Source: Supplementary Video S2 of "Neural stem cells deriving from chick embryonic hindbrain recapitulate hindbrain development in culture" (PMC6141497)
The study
The authors dissect hindbrains from stage 18 HH chick embryos (about 3.5 days), dissociate them into single cells, culture them, and examine how the cells grow, group together and differentiate under different conditions.

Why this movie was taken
It is part of a live-imaging set on how floating multicellular spheres arise from single cells. Cells were seeded at low density (100 cells/ml), probably in embryonic stem cell medium, and imaged from one day later for up to 18 h. The view is transmitted light, greyscale, with no fluorescent label, in a single panel. The stated setup is a 10x objective on an inverted confocal microscope at 38 °C and 5% CO2, one image every 5 min; the time span of this clip is not stated. No clock or scale bar is visible in the first or last frame. The red ellipse was added by the authors to mark a newly formed aggregate; the last frame is black except for this ellipse and is not data.

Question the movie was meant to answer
How do the cells in a small, newly formed aggregate behave over time, and does their number, shape or arrangement change?

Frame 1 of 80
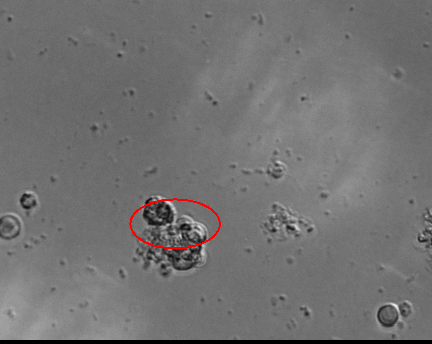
The hindbrain of a 3.5-day chick embryo is a neuroepithelium of dividing progenitors mixed with newly born neurons. In the intact tissue, N-cadherin junctions, basal matrix and neighbour signals such as Notch hold progenitors in an elongated, polarised shape. Dissociation removes those contacts, so cells round up. In other neural cultures, survivors rebuild adhesion and form floating spheres, by dividing, by sticking to cells they meet, or both. Low-density seeding makes chance encounters rarer, and the movie asks what cells in a young aggregate then do.

About a day after plating, several cells already sit together in the marked cluster, though how they came together happened before filming. The cluster is loose and mixed: a dark, granular round cell perches on top, clearer smooth-edged cells bulge from one flank, and a granular mass lies below, with small fragments along its margin. Individual outlines remain visible, so the cells have not compacted into a smooth sphere. The granular members could be stressed or dying, or simply rich in yolk and vesicles; without a label, neither viability nor progenitor identity can be read. Nearby, single cells remain round without processes, while a ragged granular patch is probably the remains of a dead cell, suggesting that survival here is uneven.

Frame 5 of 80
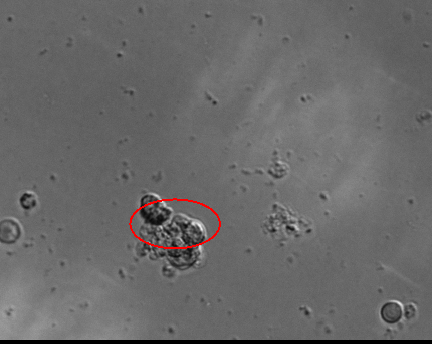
The aggregate is actively changing shape while holding together: its cells shift against one another every few minutes without letting go. The clearest change is in the dark member on top. It was nearly round, with a small cap at its outer edge. It swings slightly outward, then back, and becomes distinctly lobed, with a rounded body above a darker one and a small bulge facing the clearer cells. Because the cap was there at the start, my earlier "single round cell" may have been two overlapping bodies that have rolled apart in view. Division or blebbing by a stressed cell could also produce lobes, and no mitotic figure or cleavage furrow can be made out, so I would not count a new cell.

The clearer flank cells also change outline, and their separate bulges now form a broader, more continuous edge. Cortical actomyosin pulling against adhesive contacts probably drives this, although rolling could contribute. The isolated round cells nearby barely change, so the remodelling is local to the cluster.

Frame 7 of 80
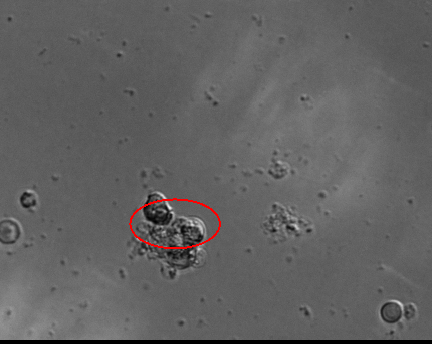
The cells stay joined while their surfaces keep deforming, and some of the deformation now looks like blebbing. On the lower flank, a pale, thin-edged bulge that was barely visible becomes a distinct rounded blister. The adjoining flank cell shows a clear crescent outside its dark, granular interior. Both fit places where membrane has lifted from the actin cortex and cytosolic pressure has pushed it out, leaving organelles behind. A thin neighbouring cell coming into focus could look similar. Blebs occur in healthy, rounded or weakly attached cells as well as in dying ones, so their persistence or retraction will be more informative than their appearance.

The dark upper member draws in the bulge that faced its neighbours and becomes a more compact, upright body. That reversal weakens division as the cause of its earlier lobing and favours contraction or rolling, though two overlapping cells remain possible. No new cell can be counted.

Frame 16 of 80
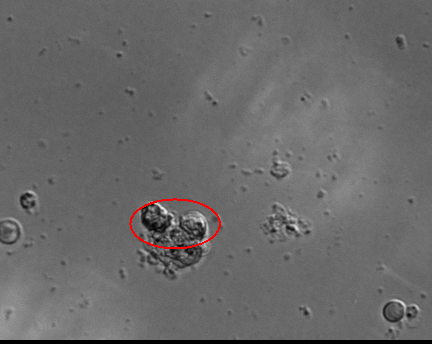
The aggregate is drawing together without becoming a smooth sphere. The dark upper member settles step by step toward the granular mass and tilts toward the flank cell. Its outer cap merges into a single oval outline, and small knobs later appear on the side facing its neighbour. Adhesion at the base, with cortical contraction, probably pulls it in, though rolling could contribute.

The flank cell moves the other way: it rises from the mass and, fairly late, rounds into a distinct sphere, so the continuous flank edge I described earlier was temporary. Higher cortical tension or a weaker contact could round it. Mitotic rounding is possible, but I see no condensed chromosomes or furrow, and a focus change may sharpen its outline.

Its clear crescent persists, which argues against a brief bleb and fits a stable protrusion or an overlapping cell. The lower blister lasts for much of the interval, then shrinks to a thin rim, as a retracting bleb or shifting cell would. No cell clearly joins, leaves or divides.

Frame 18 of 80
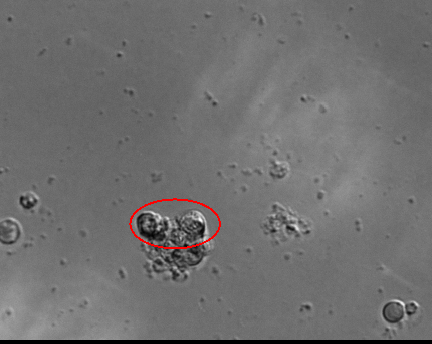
The aggregate keeps rearranging without gaining or losing a clear member. The dark upper cell sinks further into the granular mass and also rolls outward. Its tilted oval body becomes a compact, thick-rimmed sphere, leaving the small knobs bunched on its inner side, against the central mass. It now sits about level with the flank cell, with the cleft between them still open, so stronger adhesion to the mass below than to each other is one possible explanation.

The flank cell first stands out as a nearly complete sphere, then its inner edge blends back into the mass. This quick reversal, with no furrow, weakens mitotic rounding and favours rolling or brief cortical contraction, though a focus change could contribute. Its clear crescent almost vanishes at the rounded stage and then returns as a thinner rim, so I overstated its persistence: a changing protrusion or a granular cell shifting over a clearer one fits better.

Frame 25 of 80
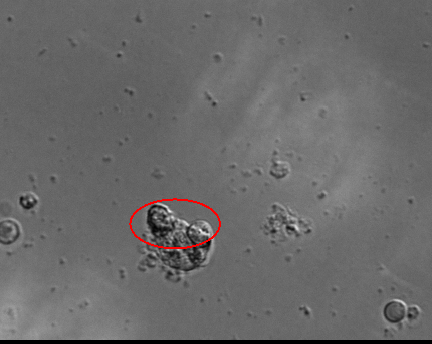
The aggregate now seems to turn partly as a unit, while its main mass rounds up. The dark upper cell dips outward, rises, then ends elongated and upright on the mass. The flank cell stands out as a sphere for most of the interval, then slides down and outward in the last steps. The fragments below shift slightly the opposite way, as a rocking cluster would carry them, and isolated neighbours hold their places, so drift of the field is unlikely. Uneven cortical pulling or passive rolling could drive the turn. My earlier reading of the dark cell being drawn in and the flank cell pushed up may partly have been the same rocking in reverse.

Not all of it is rotation: the cleft's floor becomes a smoother slope and the mass gains a rounded, continuous lower edge, with fragments left outside. This fits local compaction, probably adhesion plus contraction, though a new viewing angle contributes. The flank cell's interior changes texture, but I see no furrow or new cell.

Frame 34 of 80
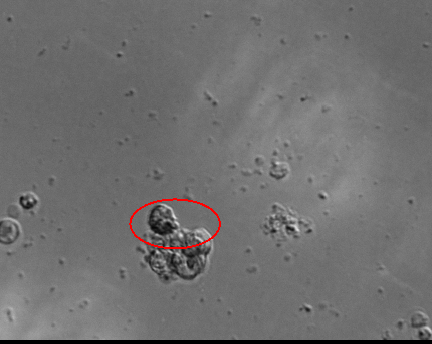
The aggregate loosens into visibly separate cells without breaking apart. Its smooth lower edge becomes scalloped early on, and by the end a large rounded body with a clear crescent hangs below, beside a smaller granular one. The compaction I described was therefore temporary, or partly a viewing angle. Changing cortical tension against weak contacts probably lets cells round up and bulge, while rolling brings hidden ones into view. The extra outlines suggest more cells, but I see no furrow or clear pair of daughters, so this is not evidence of division.

The dark upper cell first dips and rounds, then rises as an oval. Its inner knobs reappear as the cleft deepens, and its attachment to the mass seems to narrow, but holds. For a few images a thin pale line crosses it, so two overlapping bodies remain possible, though a fold or a rim of cytoplasm would look the same.

Away from the cluster, a smooth isolated sphere becomes about 30% narrower, paler and granular within a single step, then later shifts with its small companion. Membrane rupture or collapse of a swollen, dying cell would explain this. Refocusing is unlikely, because the companion touching it stays sharp through the same step.

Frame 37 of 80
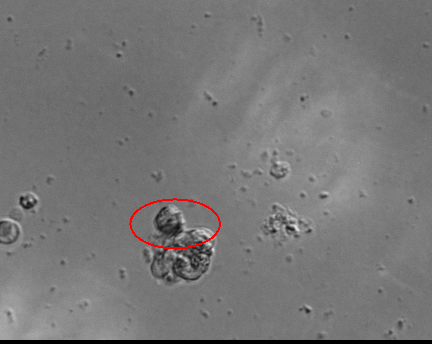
The aggregate swaps one set of contacts for another: the dark upper cell, long separated from the flank cell by a cleft, now leans over and nearly meets it. It holds its place on the mass at first, then swings inward in the last step. Its knobs and outline are smeared there while stationary debris stays sharp, so it was probably moving during the scan and its smoother contour may not be real. The mass shifts slightly the same way while most isolated neighbours stay put, so rocking of the cluster probably contributes. New adhesion between the two is possible, but they may only overlap.

The flank cell briefly rounds into a distinct sphere, then merges into a broad dome over the mass, repeating its earlier reversible rounding. Below, the smaller granular body gives way to a clear, thin-edged sphere that later elongates against its neighbour. Such a quick switch fits a large bleb or a hidden cell rolling into view better than division, and I see no furrow.

The collapsed sphere and its small companion leave the edge of the field together at once, probably carried off because they were weakly attached.

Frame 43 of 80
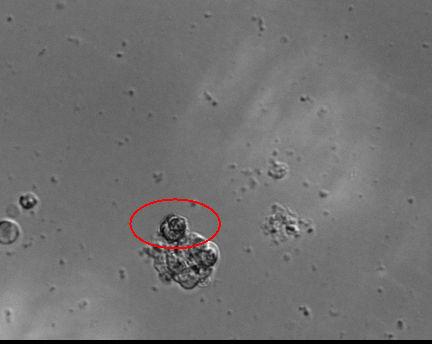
The aggregate keeps rolling over itself while its cells stay attached, and the near-contact I described between the dark upper cell and the flank cell does not last. The dark cell rounds up and the cleft reopens at once. It then sinks onto the mass and shifts inward, as the flank cell moves outward and down and the lowest cell edges back the other way. Isolated neighbours hardly move, so this looks like a turn of the cluster, driven by uneven cortical pulling or passive rolling.

The mass also becomes more crowded and lobed. The flank cell now shows a dark granular body inside a clear crescent, and a thin-walled blister appears beside the lowest cell and persists to the end, fitting a bleb or an exposed cell edge. The clear sphere below gives way to ragged granular outlines. A rounded profile now shows in the dark cell, possibly a vacuole, its nucleus or an overlapping cell. I see no furrow, so no division can be claimed.

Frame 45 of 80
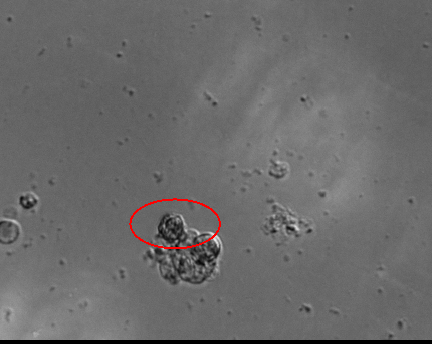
The aggregate rocks back the way it came. The dark upper cell tips outward, the flank cell rises, and the lowest cell swings under toward the flank, reversing the turn I just described, while the isolated neighbours hold their places. A back-and-forth turn fits cells pulling unevenly on lasting contacts, or passive rocking, better than steady migration.

Cells also change shape within the turn. The flank cell first blends into a broad shoulder, then rounds into a large, distinct sphere whose granular interior nearly fills its former clear crescent, repeating its earlier reversible rounding. A small clear dome emerges in the cleft beside it, either a bleb or an underlying cell edge. Below, separate lobes first stand out, then the lowest cell broadens into a smoother curve as its blister fades to a faint rim.

The rounded profile inside the dark cell breaks up into granular texture, which weakens the vacuole reading and favours rolling or a focus change. No furrow appears, and no cell clearly joins or leaves.

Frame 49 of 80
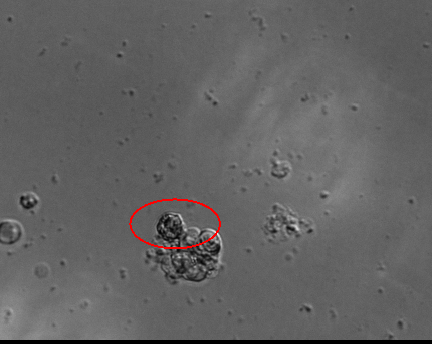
The aggregate exposes another rounded body on its upper surface while its members stay attached. The small clear dome in the cleft first flattens as the cluster shifts inward and down, then swells back and ends as a distinct, smooth sphere wedged between the dark upper cell and the flank cell. Blebs in other cells usually retract within a minute or two, so its return and growth fit a previously hidden cell rolling into view better, though a large, stable protrusion remains possible.

The flank cell loses its large spherical outline, becomes a broad shoulder, then stands out as a smaller round body with granular material left below it. My earlier "large sphere" may therefore have been two overlapping cells. The paired round profiles could suggest division, but the dome appeared before the flank body shrank, and I see no furrow.

The dark cell briefly rises on its attachment, then settles back as a compact sphere. The lower blister, which I thought was fading, becomes clear again.

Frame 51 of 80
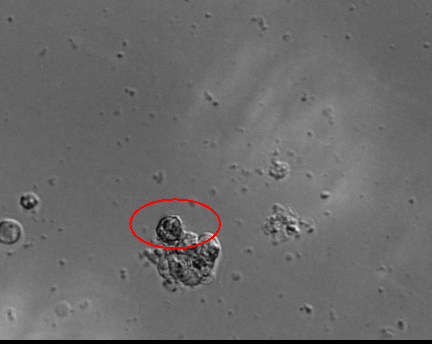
The aggregate keeps its members attached while the rounded bodies on its upper surface prove short-lived. The smooth sphere wedged between the dark cell and the flank cell first broadens, then becomes a smaller, flatter, granular lobe. I leaned too far toward a hidden cell rolling into view: a cell tucking back under its neighbours still fits, but so does a large protrusion shrinking.

The flank body rises and loses its compact round outline at once, becoming a clear cap over dark, granular contents that run down into the mass. This may be one cell with its organelles displaced from a bulging edge, or two overlapping cells. The earlier paired profiles therefore do not settle into two daughters, and I see no furrow.

In the last step the whole cluster, including the dark cell, sinks slightly while isolated neighbours stay put, probably rocking on a weak attachment. The mass gains a rounder lower edge, with fragments still outside it, but similar smoothing reversed earlier, so lasting compaction is not shown.

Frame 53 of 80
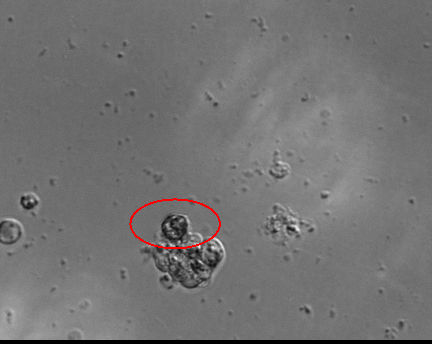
The aggregate turns again with its members still attached, in the same sense as the turn before its last reversal. The dark upper cell swings inward and slightly upward, mostly in the first step. The flank cell moves outward and down, and the small granular body below the mass edges the opposite way, while isolated neighbours stay put. Repeated reversals favour rocking around lasting contacts, powered by uneven cortical pulling or driven passively, over steady rotation.

The flank cell also regains a definite outline. Its clear cap first shrinks, then it becomes a large oval with granular contents and a clear crescent along its outer side. Displaced organelles beneath a bulging cortex remain plausible, as does one cell overlapping another. In the cleft, the flattened granular lobe becomes a smooth, clear dome again, so its shrinkage was not a final retraction; a partly hidden cell now fits somewhat better, though a recurring bleb is possible. Below, the rounder edge becomes more tapered and the blister thins, further weakening lasting compaction. No furrow or clear change in cell number is visible.

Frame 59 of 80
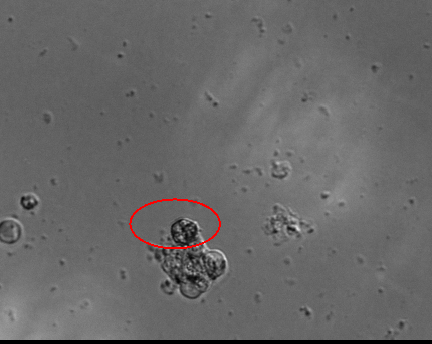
The aggregate's cells begin to bridge the cleft while others round up and bulge outward. The dark upper cell rocks outward, back and outward again, then swings inward over the last three steps. As it does, the smooth dome in the cleft shrinks, and a thin, nearly straight edge appears from the dark cell's inner side down to the flank cell. A straight edge suggests something under tension, perhaps the dome's cell stretched between two adhesive neighbours or a pulled membrane sheet, though a tilted cell seen edge-on could look the same. Earlier near-contacts here reversed, so stable adhesion is not shown.

The flank cell blends into the mass, then separates as a rounded sphere with a deep notch below. At the bottom, a clear, smooth bulge emerges beneath dark granular contents, fitting a large bleb or a cell rolling into view. The whole cluster also sinks in the last step while isolated neighbours stay put. No furrow or clear gain in cells is visible.

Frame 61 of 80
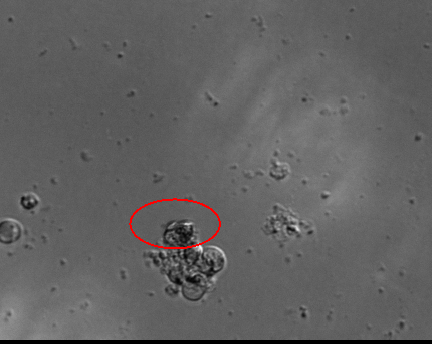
The aggregate gives up its bridge across the cleft almost at once, so the contact was not a lasting junction. In the first step the dark upper cell sinks and shifts outward, the straight edge disappears, and a rounded body shows in the cleft again, ending as a small, clear-edged dome. A stretched cell or membrane that recoiled would explain this, but so would a tilted cell turning back.

The dark cell then changes shape more than position. After holding a nearly circular outline for some 20 images, it becomes broad and lobed in a single step, with thin, clear arcs over a dark interior. A rounded cell starting to elongate for division could look like this. Surface blebbing or two overlapping bodies turning could too, and its early lobing reversed. I see no completed furrow, so division is now a real candidate but is not shown.

The flank cell first blends inward, then stands out as a sphere with a clear crescent, repeating its reversible rounding. The clear bulge below it also becomes a fuller sphere, probably a hidden cell turning into view or a large bleb. No member clearly joins or leaves.

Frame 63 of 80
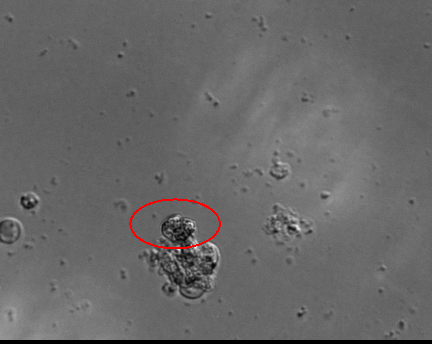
The aggregate's dark upper member now begins to look like one cell becoming two. Its upper edge carries a notch in both images, with a granular lobe on either side, and by the second it is about a fifth wider than the sphere it was shortly before. A notch that lasts while the cell widens fits a cleavage furrow. Blebbing by a stressed cell or two overlapping bodies rolling apart could also make it, and without a chromatin label I cannot see whether chromosomes have separated. The member stays apart from its neighbours on a narrow-looking neck.

The other bulging cells are drawn back against the central mass. The flank cell first becomes a smaller sphere, then loses its inner boundary and the notch below it, leaving a broad, clear-rimmed shoulder. Contact spreading between adhesive cells, helped by cortical contraction, could do this, but the same cell has merged and rounded many times, so lasting compaction is not shown. The lowest clear sphere shrinks to a shallow cap, as a cell tucking back or a large bleb shrinking would, and the cleft dome disappears.

The whole cluster shifts slightly in the last step while isolated neighbours stay put. Cell number is not yet clearly changed, because no complete boundary separates the two lobes.

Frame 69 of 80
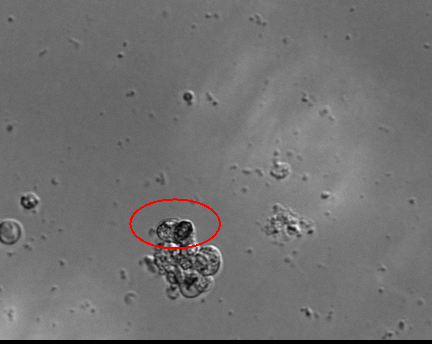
The aggregate's dark upper member finishes turning from one body into two, and division of that cell is the best explanation. In the first step a full boundary separates a paler, granular outer body from a darker, compact inner one, and the pair persists through small rocking movements. From the last single sphere to two outlined bodies took four images, about 20 min at the stated interval, short enough for a cell to pinch in two. Each half is narrower than the sphere, and if they are as deep as they look, their combined volume roughly equals it, as a split would leave. Two cells previously lined up along the view fit less well, since neither half is wide enough to give that sphere's outline, but the early cap and lobes keep this possible. The unequal textures also leave room for a dying cell breaking up; no viability or DNA marker tests that.

The flank cell first rises as a broad shoulder, then sinks and rounds into a sphere late on, reopening the notch below it. The mass separates into distinct rounded outlines, so the earlier merging again did not last; a focus change may sharpen them.

A small round body enters midway and moves step by step toward the cluster past stationary neighbours. It is probably a floating cell or fragment carried by flow, since no processes are visible. It has not reached the aggregate.

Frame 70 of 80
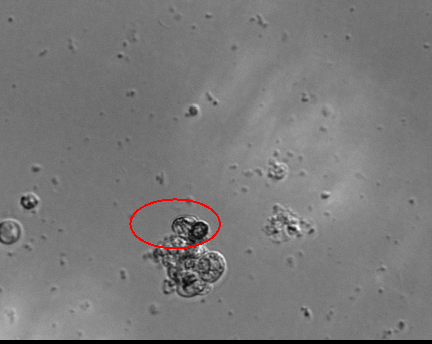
The aggregate makes another turn in its familiar rocking direction, and the two upper bodies travel through it as a joined pair. Both swing inward toward the flank cell, while that cell moves outward and down and the bottom fragments edge the opposite way; isolated neighbours hold their places. The pair moves much farther than the mass beneath, so it probably pivots on its own narrow, flexible attachment, by uneven cortical pulling or passively. Its paler outer member now overhangs a granular part of the mass, so the hold seems to be mainly through the darker one. Staying together through a large swing supports two adhering bodies, though not whether both are living cells.

The flank cell rounds more fully, with a smaller round profile on its inner side. This could be a nucleus or an overlapping cell; I see no furrow.

The free round body comes closer but has not made contact, so no cell has been added.

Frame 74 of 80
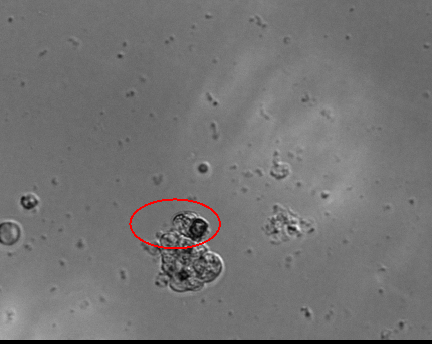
The aggregate exposes another rounded member while its upper pair keeps pivoting on one narrow hold. On the side away from the flank cell, granular material beneath the paler upper body becomes a distinct clear-edged sphere in the first step, enlarges and persists. That is long for a typical bleb, so a hidden cell turning outward is likelier, though swelling is possible; I see no furrow or paired daughters, so it does not show division.

The pair swings inward until its third step, opening a gap beneath the paler member, then partly returns. Its hold through the darker body, suggested earlier, is now clearer. The flank cell sinks briefly against the mass, then rounds again; its inner profile does not persist as a round outline, favouring overlap or rolling over a nucleus.

The free round body makes one large approach, then slows sharply and remains separate. Weaker flow or settling onto the dish would explain this; directed attraction is not shown.

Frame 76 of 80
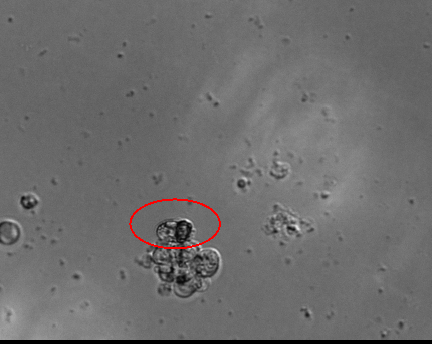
The aggregate rocks back the other way, and its upper pair settles level across the mass instead of tipping from one narrow hold. The pair swings outward and down in both steps, the flank cell rises slightly, and the lowest cell edges beneath toward it, while isolated neighbours stay put. The gap under the paler member narrows, though overlap could mimic new contact. The two bodies now meet along a nearly straight boundary, as adhering cells pressed together would. The darker one looks narrower, probably because it has turned.

Below, the clear-edged sphere flattens into a broad shoulder, then reads as one of several rounded lobes separated by notches. This fits cells rolling on weak contacts, with sharper focus perhaps adding outlines; I see no furrow, so the extra lobes are not evidence of division.

The free round body blurs, then passes sideways and away without touching the cluster. That argues against my settling suggestion and favours passive drift, so no cell was recruited.

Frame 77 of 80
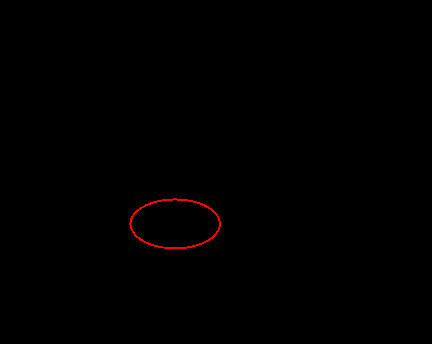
The recording ends here: this frame is black apart from the authors' ellipse, so it says nothing about the cells, and the aggregate did not vanish or die. The last visible state is a loose, lobed cluster, with the two upper bodies still pressed together on the mass and the flank cell still rounded.

Across the filmed period, the members kept their hold while changing shape and rocking back and forth. Weak but lasting adhesion combined with changing cortical tension would probably produce this, with passive rocking contributing. One upper cell also probably divided late on: a sphere broadened, notched and became two bodies that then stayed separate for about an hour, which fits the authors' description of proliferation within this cluster. Two cells that had overlapped, or a dying cell breaking up, are not fully excluded. The many other new outlines could be hidden cells turning into view or blebs, since images 5 minutes apart could make repeated blebs look like one lasting bulge. I saw no recruitment, and neither lasting compaction into a smooth sphere nor differentiation was demonstrated.

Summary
In intact hindbrain, junctions and matrix hold progenitors in shape; dissociated cells round up and must rebuild contacts. Times assume each movie frame is one 5-min image, giving about 6 h. The aggregate exists at the start as a loose cluster: a dark upper member, a flank cell and a granular mass. By about 2 h (frame 25) its lower edge becomes rounder, but by frame 34 (about 2.75 h) it is lobed again. Through frames 43-53 (about 3.5-4.3 h) the cluster rocks back and forth while rounded bodies appear and disappear in the cleft. A brief bridge across the cleft, seen by frame 59 (about 4.8 h), is lost by frame 61. The main event follows: the upper member, one round body at frame 60, is lobed at 61, notched at 62-63 and two bounded bodies by 64 (about 5.25 h), which stay together but separate to frame 76. Weak, lasting adhesion with changing cortical tension probably explains the rocking, helped by passive movement; beating surface processes, which help propel neurospheres in other cultures (PMC3367915), cannot be seen here. Frames 77-80 contain no data.

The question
The movie answers this largely. Shape and arrangement clearly change: cells round, bulge and merge with the mass reversibly, and the cluster repeatedly turns while its recognisable members stay attached. Frames 1, 25, 49 and 63 show this, ending with a lobed cluster rather than a smooth sphere. Cell number probably rises by one in the upper member. The split takes about 20 min, lasts the remaining hour, and leaves two smaller bodies whose estimated volumes roughly add up to the original sphere. The authors describe proliferation in this cluster, and their companion movie of a dividing cell shows a similar split into halves that stay separate. The caution is that the upper member looked lobed and larger early on, so two overlapping cells, or a dying cell breaking up, remain possible; a chromatin label would decide. Other new outlines, as by frames 34 and 49, could be hidden cells, blebs or focus changes. A free body approaches in frames 69-74 but passes by frame 76 without joining, so no recruitment is shown. Differentiation cannot be read without markers.

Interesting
1. The flank cell rounds and merges repeatedly, while most isolated cells barely change. Contacts may stimulate cortical contraction, or aggregated cells may simply be rolling or dying. The contrast is fairly clear, its cause uncertain. Fast z-stacks with membrane and actin reporters, a viability dye and myosin inhibition would test this.

2. Fragments cling to the mass's margin through much of the movie and move with it. Debris, released DNA or matrix could help glue the cluster together, beside or instead of cadherin. I am confident of the association, but the glue is a guess. DNA and N-cadherin staining, DNase treatment and calcium chelation, which blocks membrane adhesion of rat neural progenitors (PMC3367915), would separate these.

3. One smooth isolated sphere shrinks and turns granular within one step, between frames 29 and 30, while another persists to frame 76. Survival may differ between lone and grouped cells. I am fairly confident of collapse, since the companion touching it stays sharp, but not of that link. Viability and caspase dyes, tracked across many singles and aggregates, would test it.

